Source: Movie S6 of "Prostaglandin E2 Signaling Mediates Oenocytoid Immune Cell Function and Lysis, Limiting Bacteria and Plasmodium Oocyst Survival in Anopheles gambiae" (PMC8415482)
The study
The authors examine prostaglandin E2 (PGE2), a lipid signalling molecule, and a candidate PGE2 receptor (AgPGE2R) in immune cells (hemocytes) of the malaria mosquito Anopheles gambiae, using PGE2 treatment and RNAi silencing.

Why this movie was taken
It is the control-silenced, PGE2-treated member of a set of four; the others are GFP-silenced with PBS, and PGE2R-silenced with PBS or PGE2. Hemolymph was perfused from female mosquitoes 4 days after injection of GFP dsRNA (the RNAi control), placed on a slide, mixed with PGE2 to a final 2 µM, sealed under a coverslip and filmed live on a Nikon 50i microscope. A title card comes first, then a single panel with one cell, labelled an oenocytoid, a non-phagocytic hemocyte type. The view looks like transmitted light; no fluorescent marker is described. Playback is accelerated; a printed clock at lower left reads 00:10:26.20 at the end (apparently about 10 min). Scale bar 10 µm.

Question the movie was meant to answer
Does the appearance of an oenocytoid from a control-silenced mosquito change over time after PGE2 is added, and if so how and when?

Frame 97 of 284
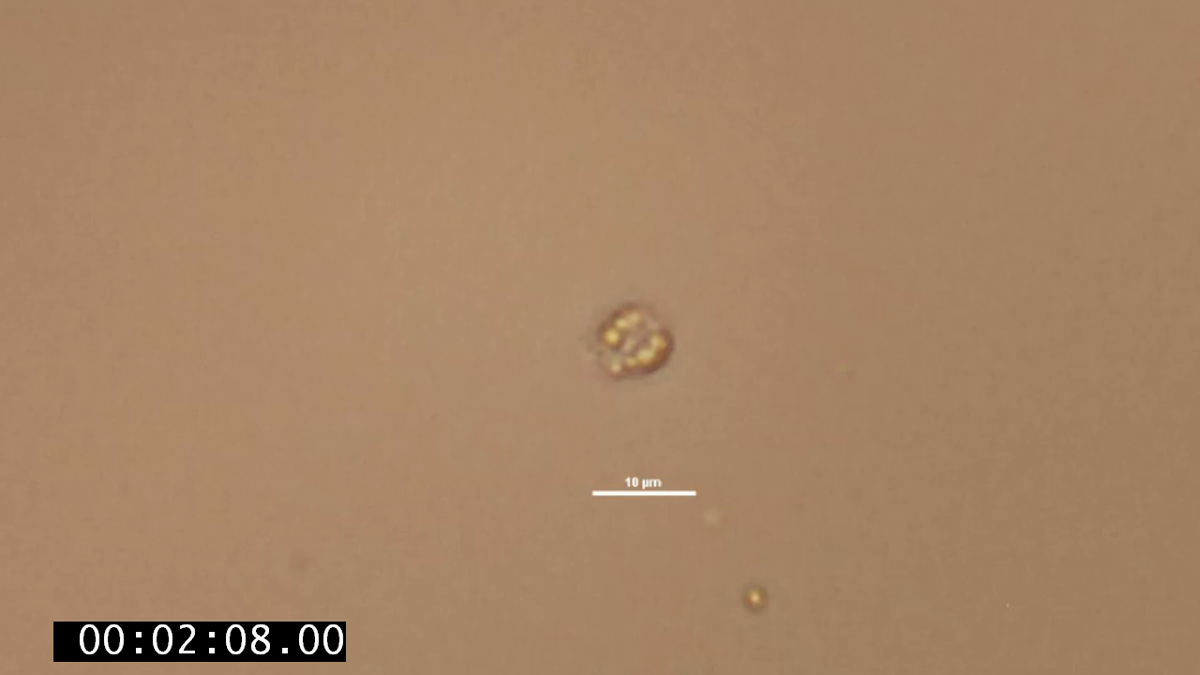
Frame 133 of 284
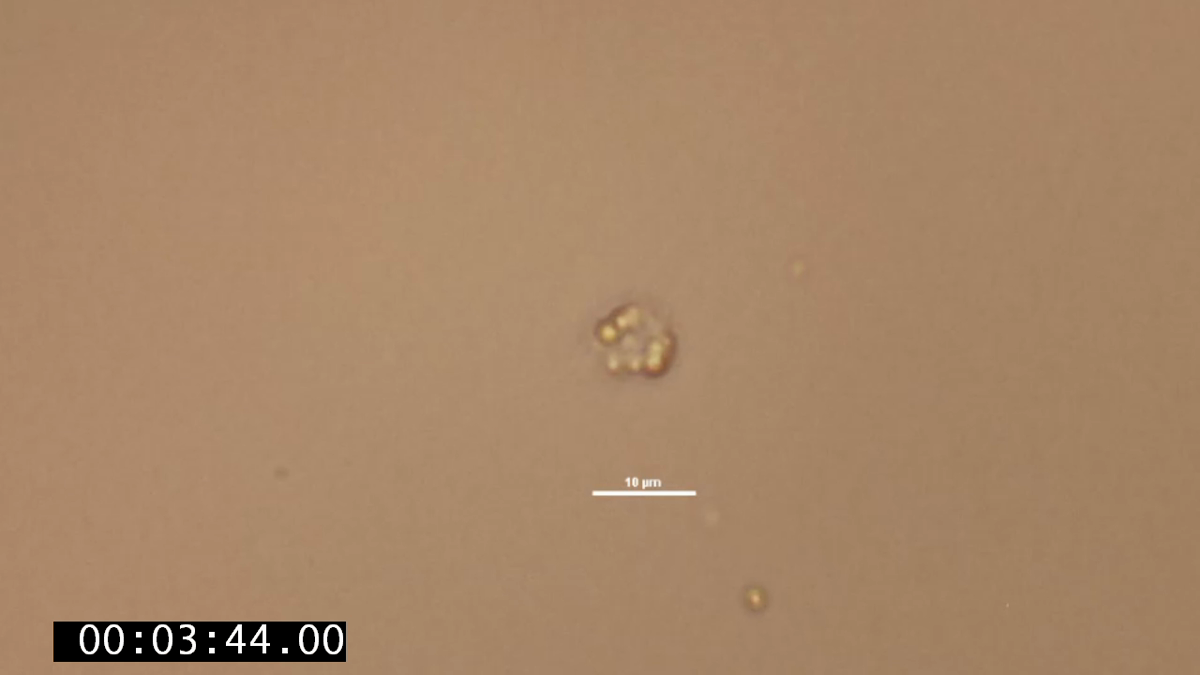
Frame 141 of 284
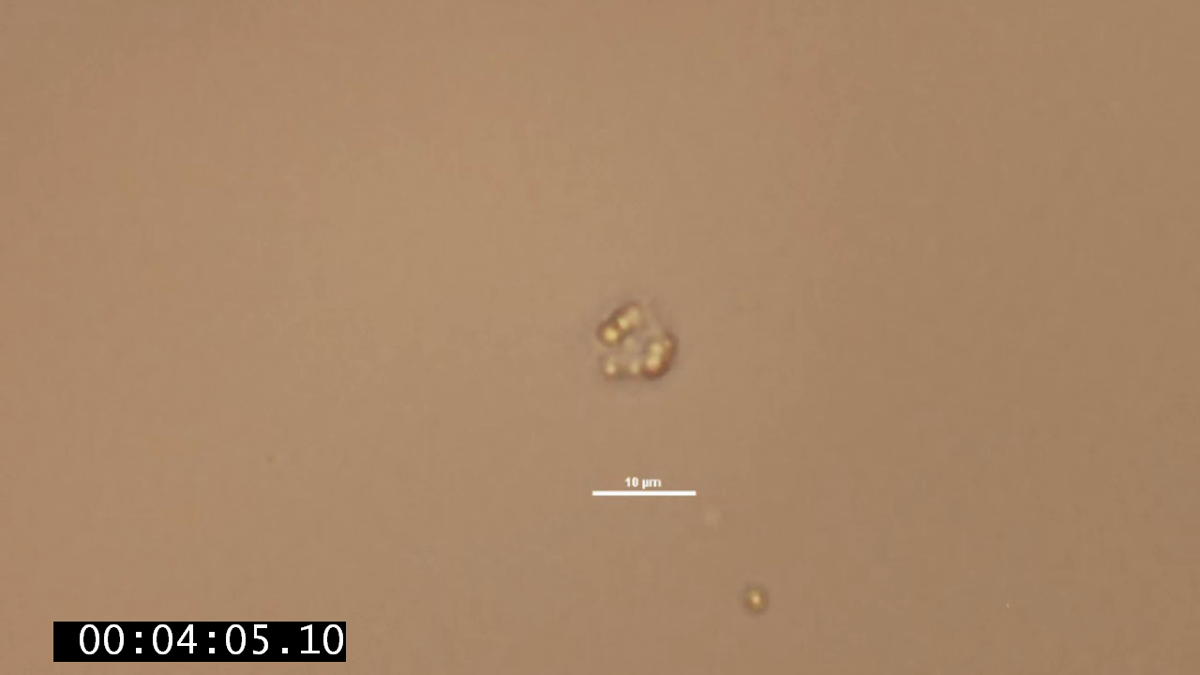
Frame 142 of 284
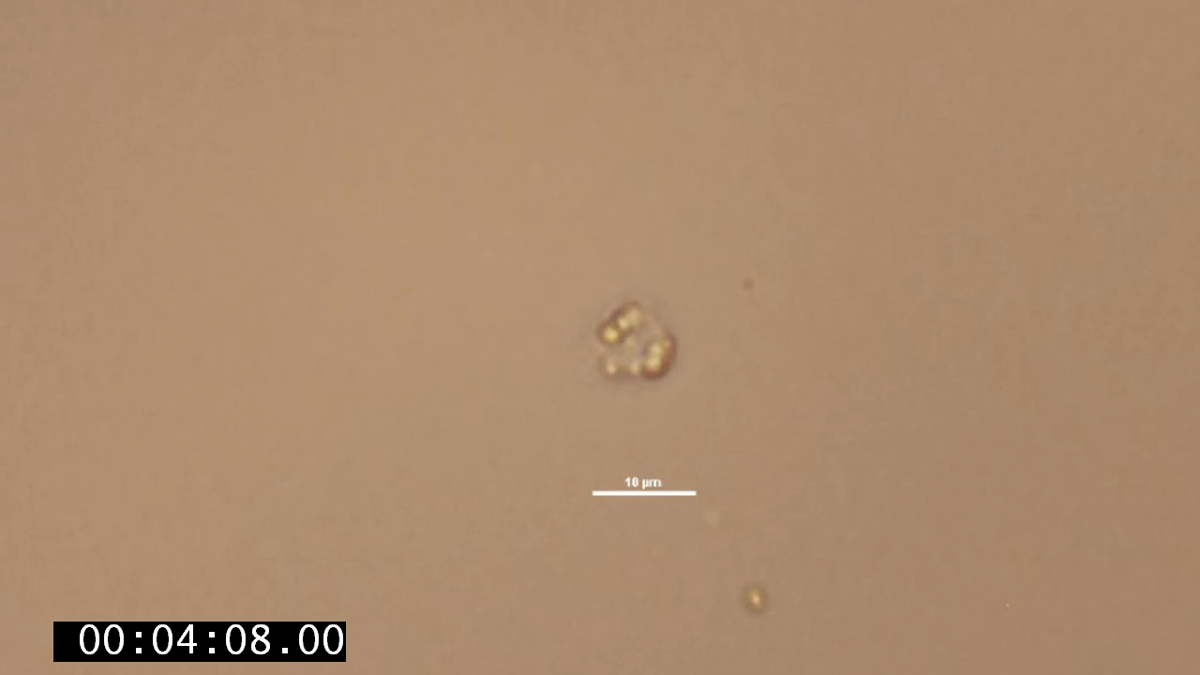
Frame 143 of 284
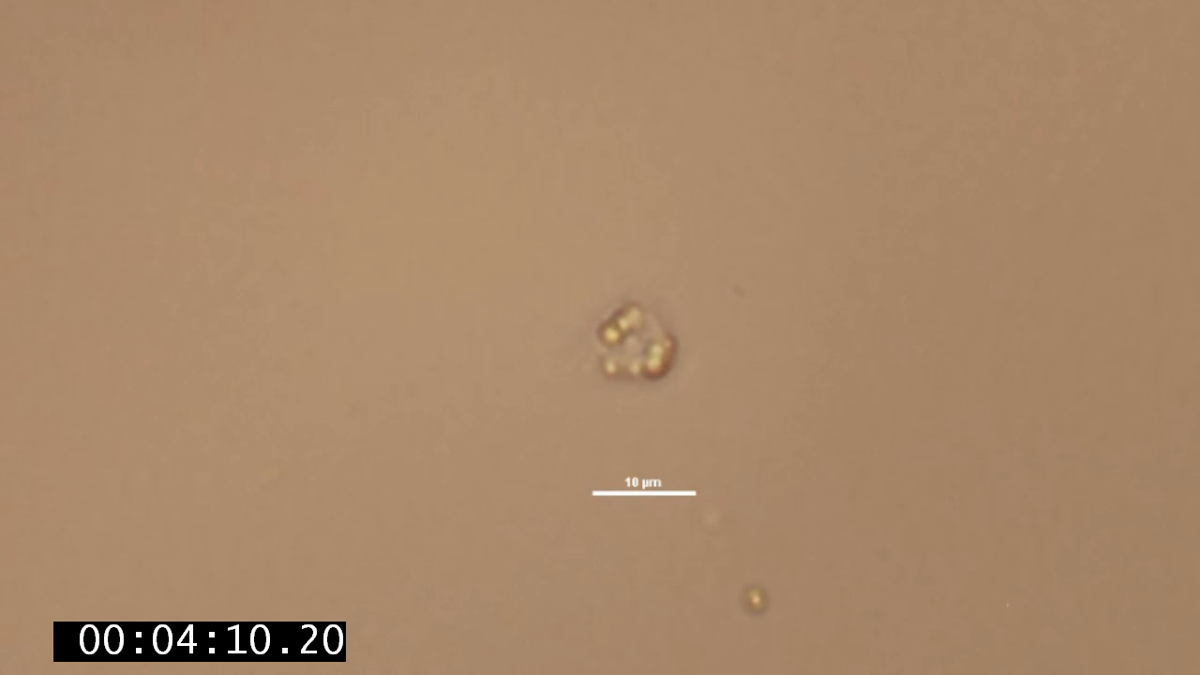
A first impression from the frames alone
Cell becomes a pale-centred ring that keeps its inclusions and its span, without swelling or bursting. Frames: the compact cell, with inclusions set in denser material, becomes a ring of separate refractile beads around a centre nearly as pale as the fluid. Its span stays near 7.5-8 µm and no beads scatter. At 4:37, with the nearby particle sharp again, the interior is still paler than in the first minute, so focus alone is a poor explanation. Known: prophenoloxidase generally lacks a secretion signal, and oenocytoids are thought to release it by lysis, usually pictured as rupture. Inference: soluble cytoplasm may leave through small or local membrane failure while cortex or an internal scaffold traps the organelles. That would be a selective emptying mode that could release enzyme without dispersing the cell body. Pore-forming lytic death is one candidate mechanism; nothing here tests it.

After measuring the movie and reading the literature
Lysing mosquito immune cell leaves its granules behind
Over about two minutes a mosquito immune cell loses its dark outline on two sides and its centre fades to nearly the brightness of the fluid, while its shiny granules stay together; the paper reports this as rupture, and a similar fading occurs in one of its three controls without prostaglandin.

The tests that would prove emptying, a cytosolic dye leaving or an impermeant dye entering, cannot be done on these transmitted-light movies, and there is one cell per condition. What follows is morphology.

An oenocytoid from a control-silenced mosquito, in 2 µM PGE2, starts as a compact body with a dark rim and bright inclusions. The first reader saw a pale-centred ring form without swelling or bursting. The paling is real: core brightness relative to fluid is -0.069 early and -0.018 late with focus matched by a nearby particle. It is not monotonic; the core darkens from -0.056 to -0.084 before paling. Bright peaks near the cell number 13 at the start and 14 at the end.

'Without bursting' does not hold. The rim fades at lower left from about 1:28 and upper right from about 1:57. With focus matched these sectors weaken at least twofold while two others are unchanged. The first rim losses precede the core half-point at 2:53, though the order weakens at a stricter threshold. Faint material lies outside the left margin. Apparent diameter rises 5-7% and falls back, so swelling is neither shown nor excluded.

Rim loss leaving a bead-holding remnant occurs in 4 of 6 cells: all three with PGE2 (S2, S6, S8) and one of three with PBS (S7). S1 and S5 lose no sectors at any threshold. The four are not alike: S2 fades in about 5 s and splits into two clumps, S8 loses most of its rim over minutes, and S7 becomes a larger pale shell. Only S6 shows two gaps between unchanged sectors. Bright peaks decline in S2, S7 and S8, so retention may be incomplete.

The paper reports the event. Figure 5F shows this cell with an arrow for lysis, and the text calls it rupture independent of AgPGE2R and perhaps sensitized by injury. Figure 6 draws lysis as outward bursting. I found no mention of the retained inclusions or of the fading PBS cell.

The best explanation is ordinary lysis that leaves a remnant. Escape of soluble proteins with organelles retained is known in mammalian pyroptosis, and PGE2-driven osmotic lysis of oenocytoids in a moth. A selective emptying mode, pore or scaffold is untested; granules in still fluid may just stay where they are. What remains is a short descriptive sequence and a caution: the S7 control weakens the attribution to PGE2. Filming many cells with both dyes, under PBS and PGE2, would decide.

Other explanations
1. Focus or tilt alone: about 8%. For: focus wanders, the cell drifts, defocus alters the ring in frames 49-50, and the particle may lie at another depth. Against: focus-matched core and sector differences, and unchanged sectors in the same frames; S5, over particle contrast 0.22-0.46, shows no lost sectors.
2. Dilution by water entry with an intact membrane: about 10% as sole cause in S6. For: S7's fitted rim diameter goes from 6.9 to 7.9 um over frames 155-275 as the rim fades (the earlier values locked onto an inner ring); NKCC-driven water entry is the reviewed model in Spodoptera. Against: S6 rises only 5-7% and loses rim locally. Swelling then failure is compatible with the best explanation.
3. Handling, slide or dsRNA injury rather than PGE2 as at least part of the trigger: about 40%; this concerns cause and overlaps the others. For: S7 in PBS; the paper suggests injury sensitizes cells; S6 is irregular at frame 51. Against: S1 and S5 stay intact. One cell per condition cannot decide.
4. Flattening or rearrangement without content loss: about 7%. For: the core darkened before it paled. Against: sector-specific loss of rim contrast.

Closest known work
Nearest: PMC10611922 (opened). Mammalian pyroptotic cells release soluble proteins of a wide size range while organelles stay in the corpse. Same principle; differs in cell, trigger and direct biochemistry, which is absent here.
PMC8415482 (source, opened): same cell and event, called lysis.
PMC7912528 (review, opened): PGE2-driven oenocytoid lysis in Spodoptera through a receptor and NKCC1, releasing prophenoloxidase; the passages read do not mention organelle-retaining remnants. Primary Shrestha papers not opened.
PMC7023112 (review, opened): Drosophila crystal cells release PPO2 by rupture.
PMC6294780 (abstract only): subcellular events before rupture in pyroptosis.
Left as new: only a description, in 4 of 6 mosquito cells, that a bead-holding remnant stays after rim loss, plus the uncommented S7 control.

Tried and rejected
First segmentation used a wrong particle position; redone. Fitted rim diameter jumped between inner and outer rings in S6, S8 and early S7 and was not used there. S2 diameters in a check used an assumed scale and were dropped. Core brightness does not detect lysis in S7 or S8, whose cores began near background; rim depth by sector was the common test. A general claim that opening is localized, or follows one route with and without PGE2, was dropped after a check. A pore mechanism could not be tested.

